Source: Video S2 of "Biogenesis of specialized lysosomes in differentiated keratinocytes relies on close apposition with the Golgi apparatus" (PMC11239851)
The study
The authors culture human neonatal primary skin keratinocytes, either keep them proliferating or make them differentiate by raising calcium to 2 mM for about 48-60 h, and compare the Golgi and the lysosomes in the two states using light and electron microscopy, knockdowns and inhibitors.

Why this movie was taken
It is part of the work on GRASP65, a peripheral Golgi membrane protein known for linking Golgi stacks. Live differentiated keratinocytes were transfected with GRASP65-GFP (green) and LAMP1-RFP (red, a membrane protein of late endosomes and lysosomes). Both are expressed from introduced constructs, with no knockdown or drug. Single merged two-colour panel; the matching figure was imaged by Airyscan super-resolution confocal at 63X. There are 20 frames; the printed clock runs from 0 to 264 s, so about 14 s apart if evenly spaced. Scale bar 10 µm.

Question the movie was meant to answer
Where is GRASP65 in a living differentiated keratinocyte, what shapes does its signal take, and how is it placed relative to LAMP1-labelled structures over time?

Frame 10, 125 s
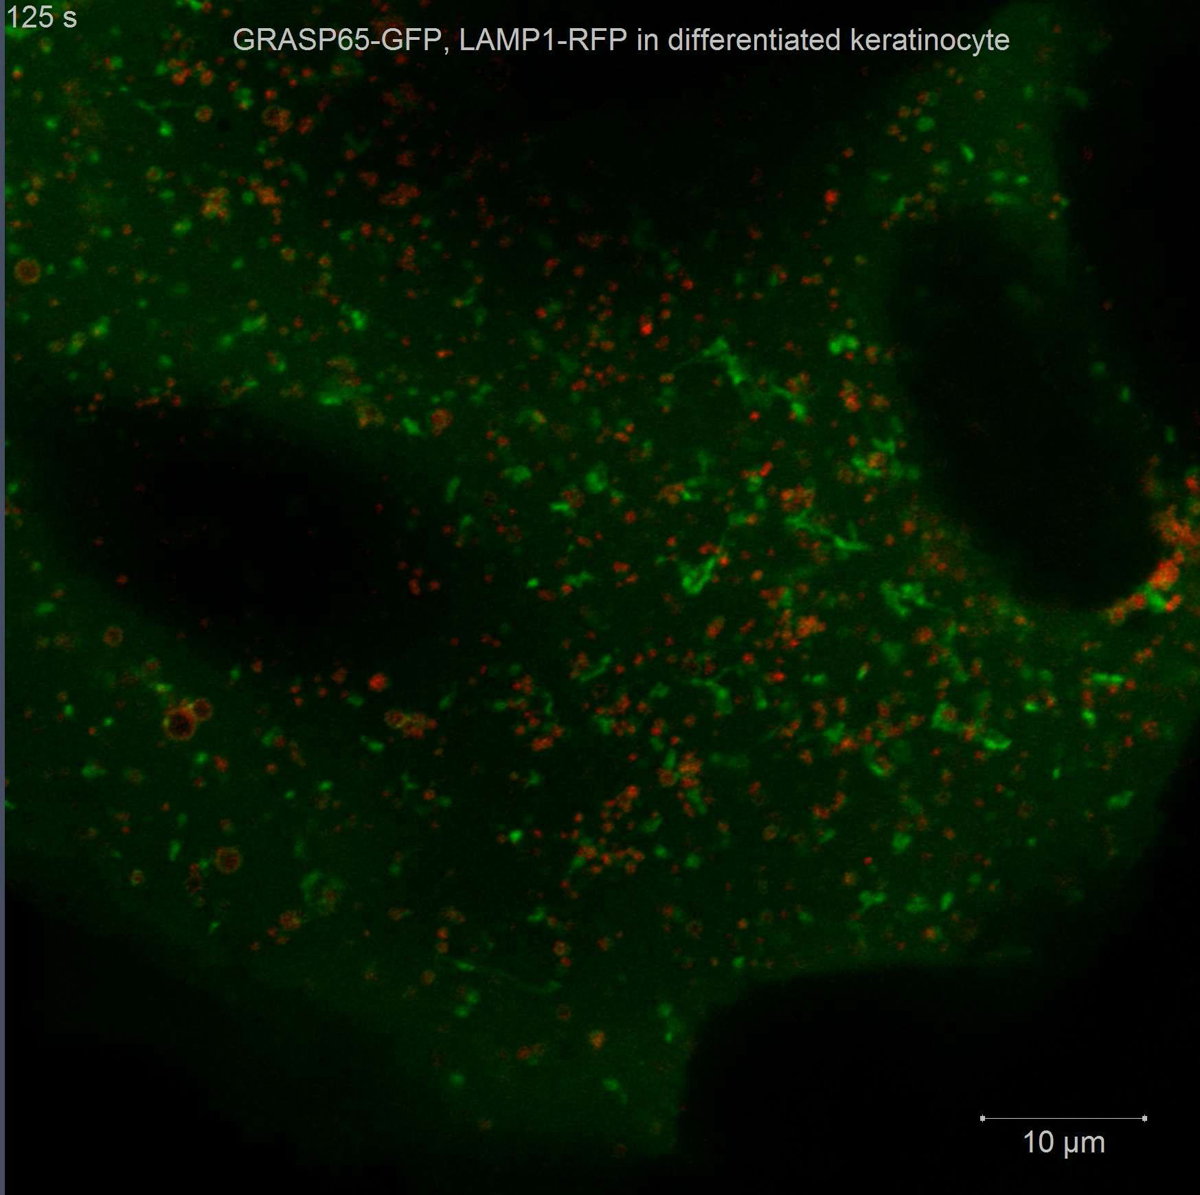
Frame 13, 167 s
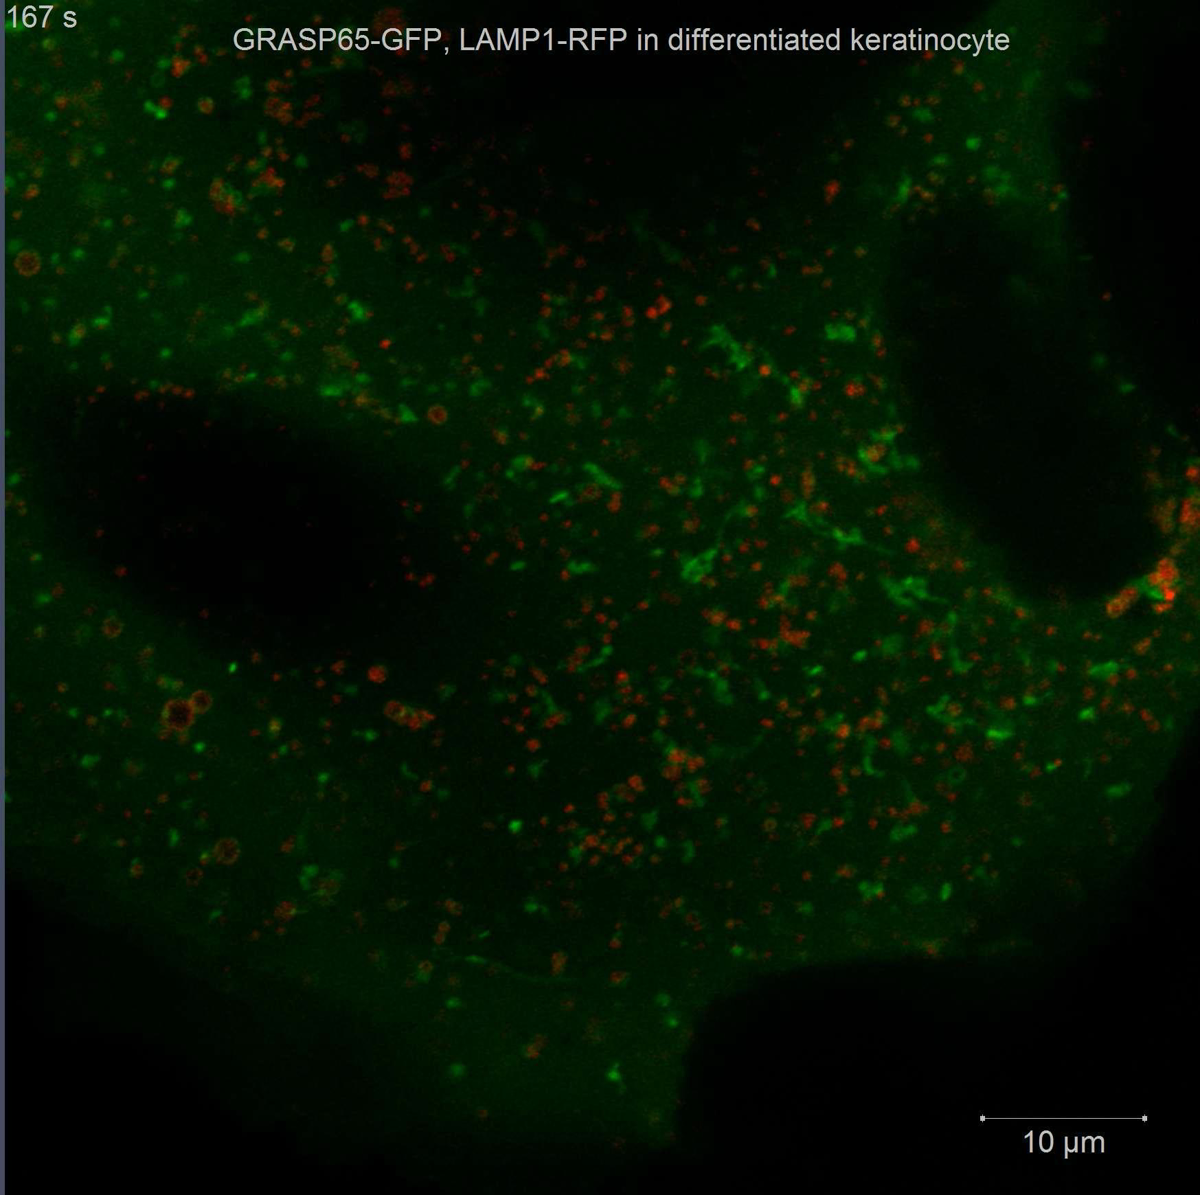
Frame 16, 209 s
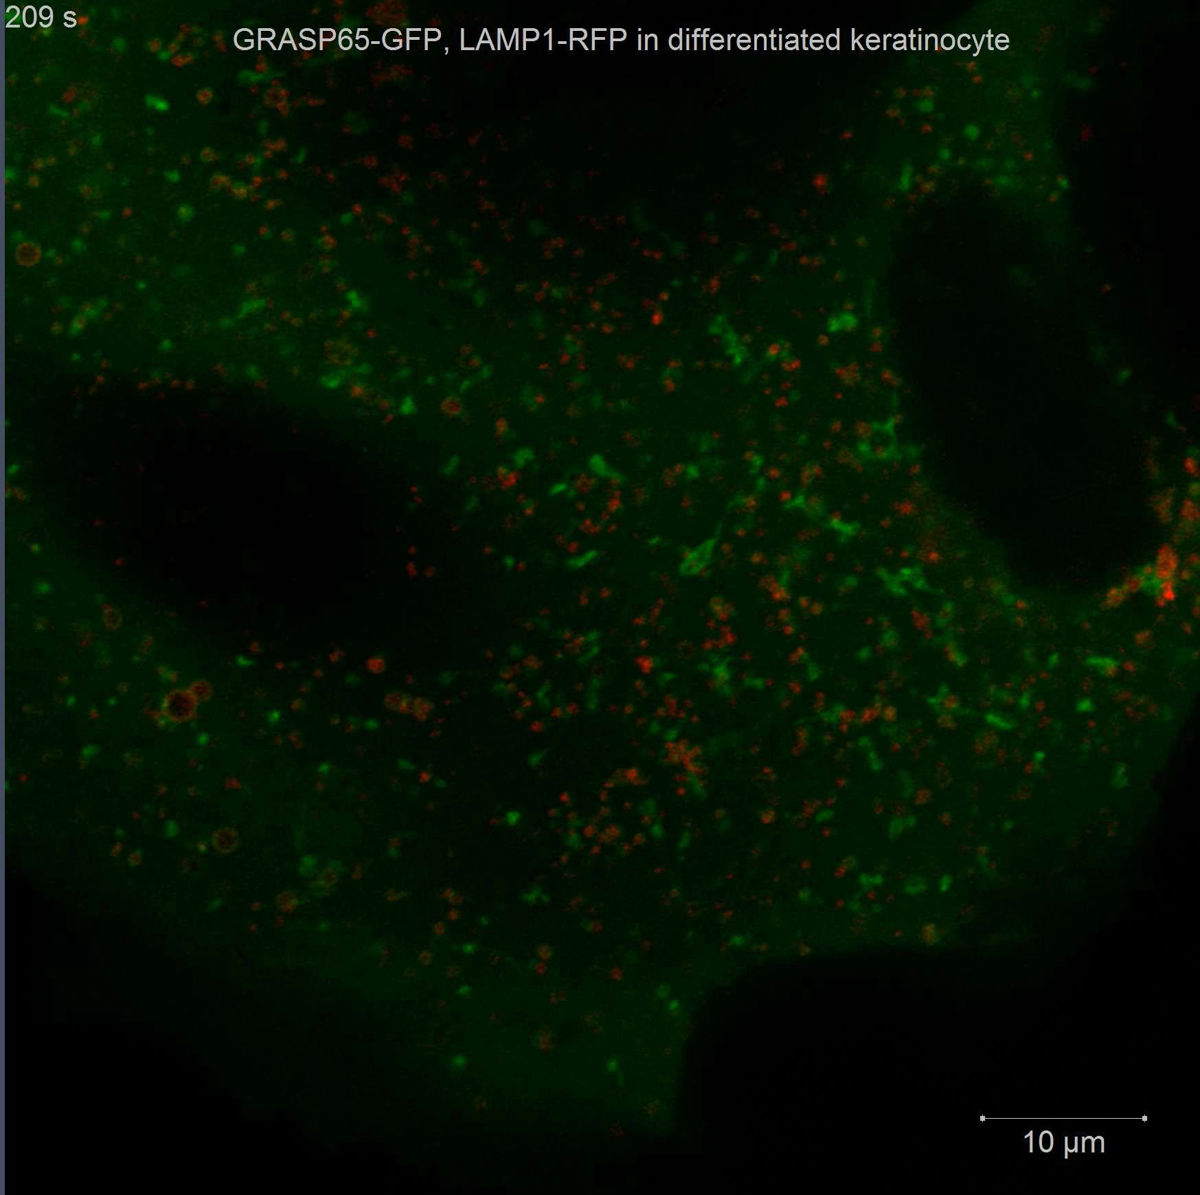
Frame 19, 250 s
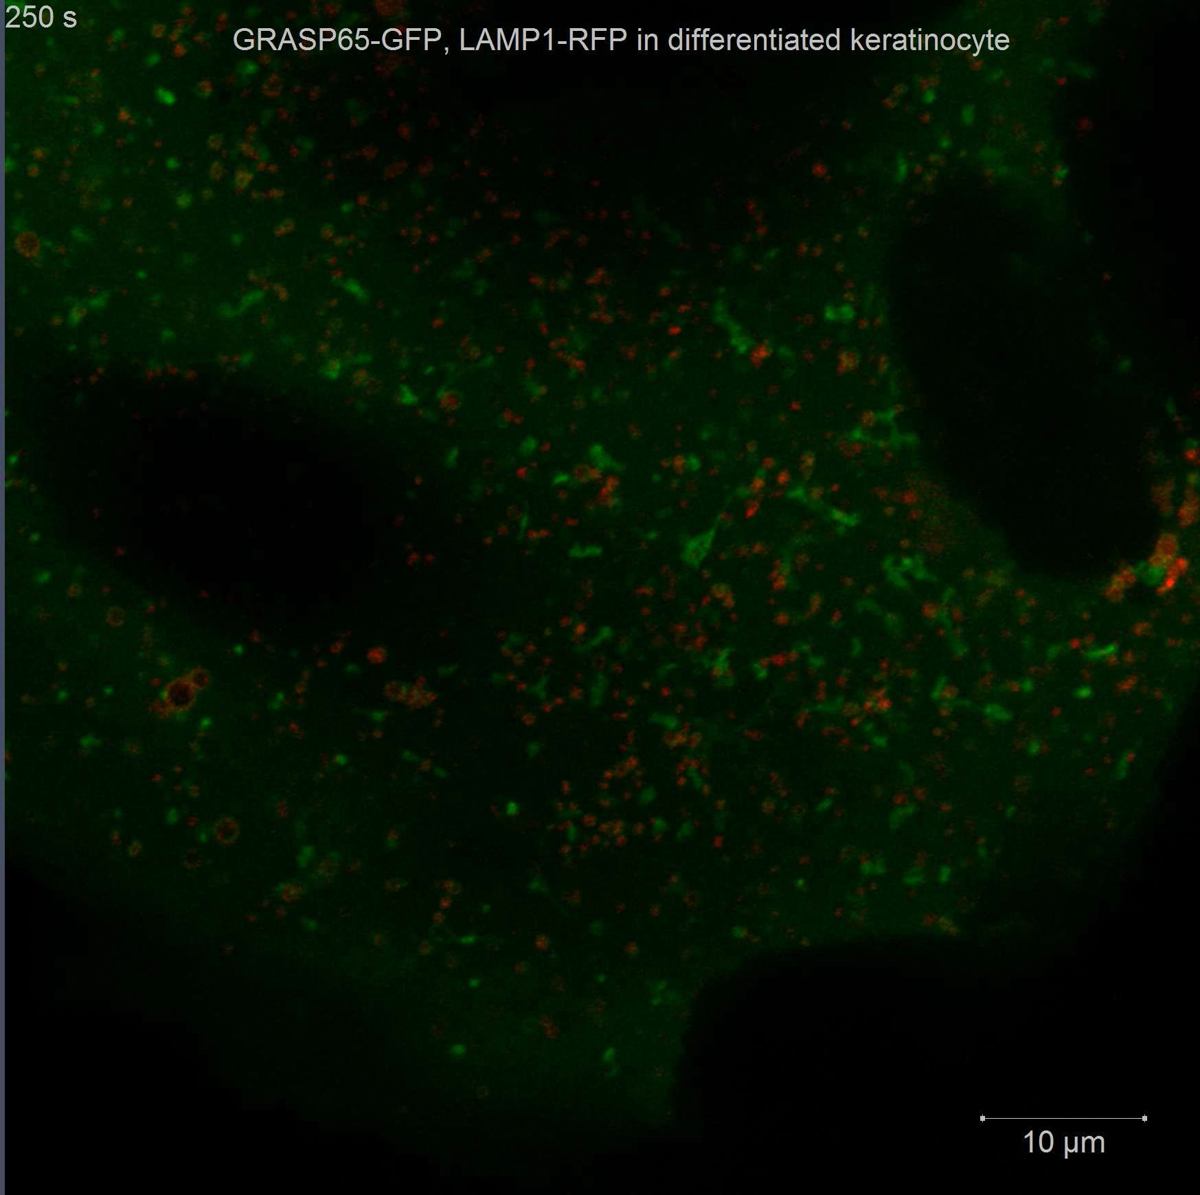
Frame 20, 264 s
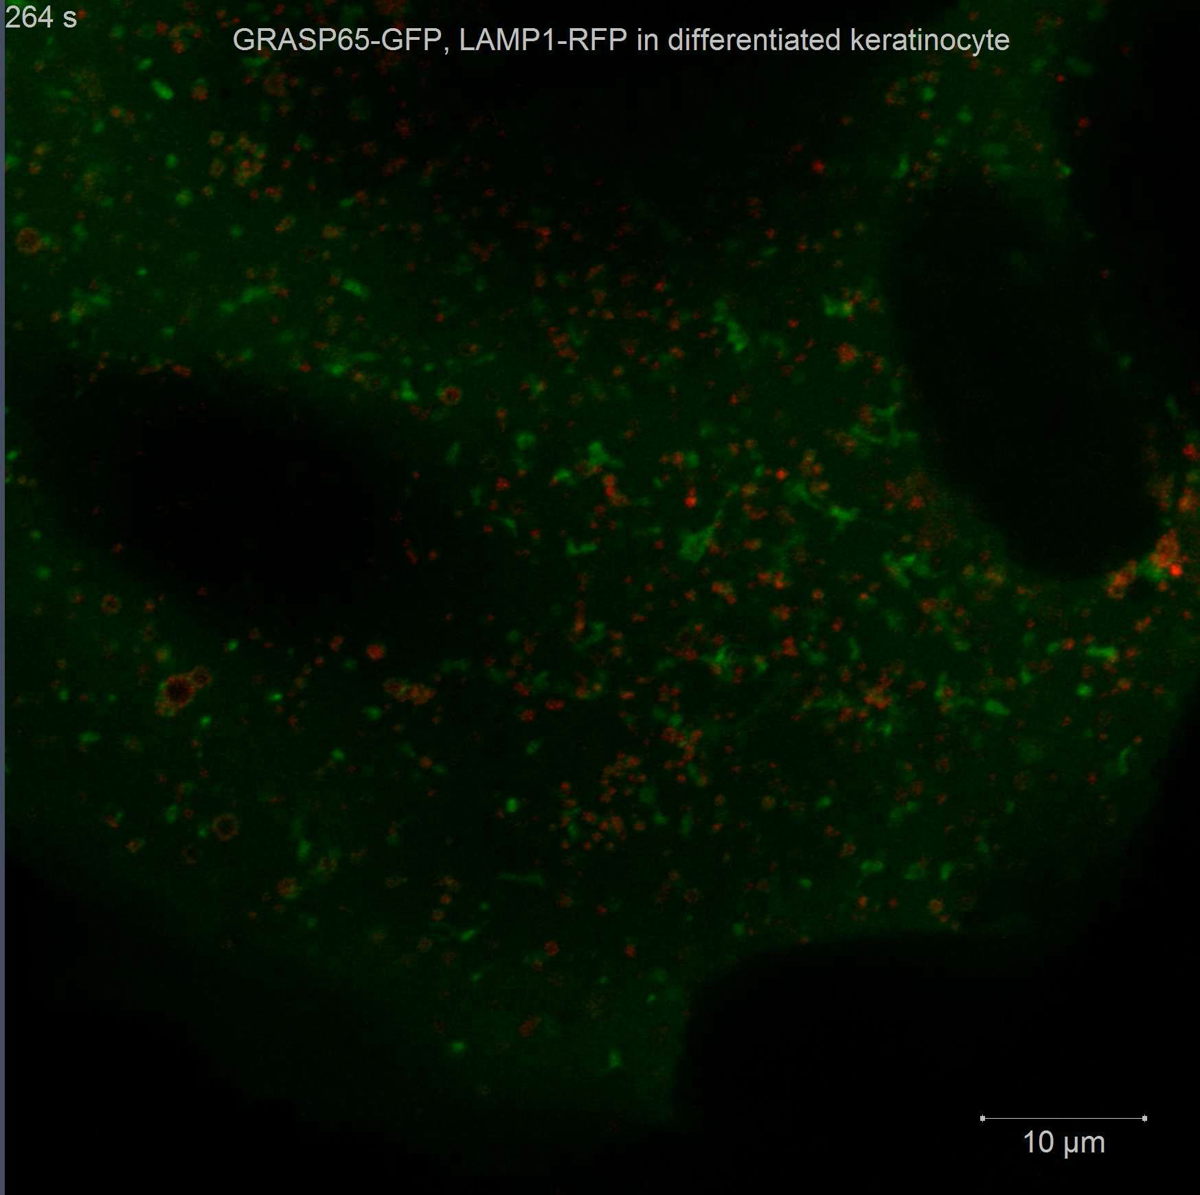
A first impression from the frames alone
A thin GRASP65 strand bridges the same two Golgi pieces for about 140 s. Seen: a strand about 2 µm long, on the line of a fainter one present by 28 s, is continuous from 125 to 264 s. It survives the opening of its parent body into a loop at 139-153 s, while other tubules come and go within 15-60 s. Inference: two tubule classes may coexist, free-ended ones that retract and doubly attached bridges that persist. Bridges could let dispersed Golgi elements share content without forming a ribbon. A tubule held along a microtubule is an alternative.

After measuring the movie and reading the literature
Long-lasting thread between two Golgi pieces
In one mature skin cell with a scattered Golgi, one thin thread marked by GRASP65 runs between the same two Golgi spots for at least 139 seconds, but the movie does not show whether it is a fused tube, whether anything passes along it, or whether such threads form a special class.

First the limits. Whether two Golgi pieces share content through this strand needs bleaching with a resident membrane enzyme; whether it is held on a track needs a microtubule label; whether it is fused at both ends needs finer resolution. None can be tested here, and the one count I made for two tubule classes failed its own control.

Keratinocytes scatter their Golgi into ministacks as they differentiate (source text). In one such cell, one GRASP65 strand links two spots about 3.2 um apart across a gap of about 1.8 um. After drift correction it is absent at 0 and 14 s, appears at 28 s, is partly hidden by lysosomes at 84-111 s, and is seen in 11 of 11 frames from 125 to 264 s. Lines shifted sideways do not persist. The body opens from a V into a loop meanwhile, though near-saturation in the first frames leaves the onset uncertain.

It is not proven exceptional. My 11 of 11 comes from a line placed by hand. Placed automatically, the same pair scores 5 of 11; 10 of 121 pairs score as well or better, counting this one, and 11 of 600 random lines do so. A least-cost path gave P 0.07-0.29. Other links also last, including one at or above threshold in 18 of 20 frames and an arc strong over much of frames 2-12. This counters the claim that other tubules go within 15-60 s.

The two-class idea is therefore not supported. The census gave longer runs for two-ended ridges (median 4 against 2 frames), but it listed this very strand, running over frames 3-20, as one-ended. The lifetimes overlap.

I favour a tubule joining two pieces (about 60%); one elongated element thinned in the middle is the main rival (about 27%). What is seen is the line and its duration. Membrane continuity, exchange, cause and mechanism are untested.

No movie here repeats it: the proliferative GRASP65 cell has a compact Golgi, and the ARF1 cell shows a connecting line in only one inspected frame. The source figures with this experiment, Fig. 3A and S3C, do not describe bridges.

Stable or transient links between stacks are already proposed (PMC6713163), and GRASP65 supports cis-Golgi continuity (PMC4058077). What is left as new is the timing of one strand in one cell.

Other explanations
1. One elongated Golgi element, thinned or partly out of focus in the middle, rather than two joined pieces: about 27%. For: static ends and line; elongated curved elements in Fig. S3A. Against: no strand in frames 1-2. A single plane cannot settle it.
2. A tubule along a microtubule whose tip lies beside, not fused to, the partner: about 9%. For: a gap below about 0.3 um is possible; census called it one-ended. Against: no retraction in 139 s. No microtubule label.
3. Chance alignment, lysosome bleed-through or compression: about 4%. For: LAMP1 on the line in frames 7-9. Against: little red along it from frame 12; shifted lines do not persist.
Separate claim, two lifetime classes: the only support is a census that misclassified the strand. Of ridges lasting 20 frames, 6 were called one-ended and 3 two-ended. A both-ended arc looks clear by eye only in about frames 10-14, but its trace is also at or above 0.8 in frames 8 and 18-20, so it cannot be timed well either way.

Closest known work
Nearest, opened: PMC6713163 (passages), a review: stacks are thought to fuse laterally, giving stable or transient tubular connections, a model it disputes. Same: tubular links between stacks. Differs: ribbon Golgi, no timing of one link.
PMC4058077 (opened, passages): GRASP65 loss slows cis-Golgi photobleaching recovery, read as lost links. Differs: no link is seen directly.
PMC4530959 (opened, passages): GRASP65 on Golgi-attached tubules of about 3-20 um with BFA and PKA inhibition. Differs: drug-induced retrograde tubules.
PMC4213061 (opened, passages): says some Golgi tubules may keep ribbon architecture.
Not opened, openings only: PMC5619803, PMC9263219, PMC3787390.
Left as new: the timing of one GRASP65 strand in a naturally dispersed keratinocyte Golgi, n = 1. No such case turned up in 8 searches of open papers.

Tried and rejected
Least-cost path against peak pairs: strand not exceptional in single frames. Automatic lines between peak pairs: the strand's own pair scores 5 of 11 and is not the best, so the 0 of 121 figure is not used as proof. Census of one- and two-ended ridges: rejected as a test of two classes, because it called the strand one-ended, was not validated by hand and may count lysosome rings. Hand traces of six other lines: fixed polylines do not follow moving tubules, so lifetimes are rough. Drift, bleaching and lysosome bleed: do not explain the strand after frame 9.

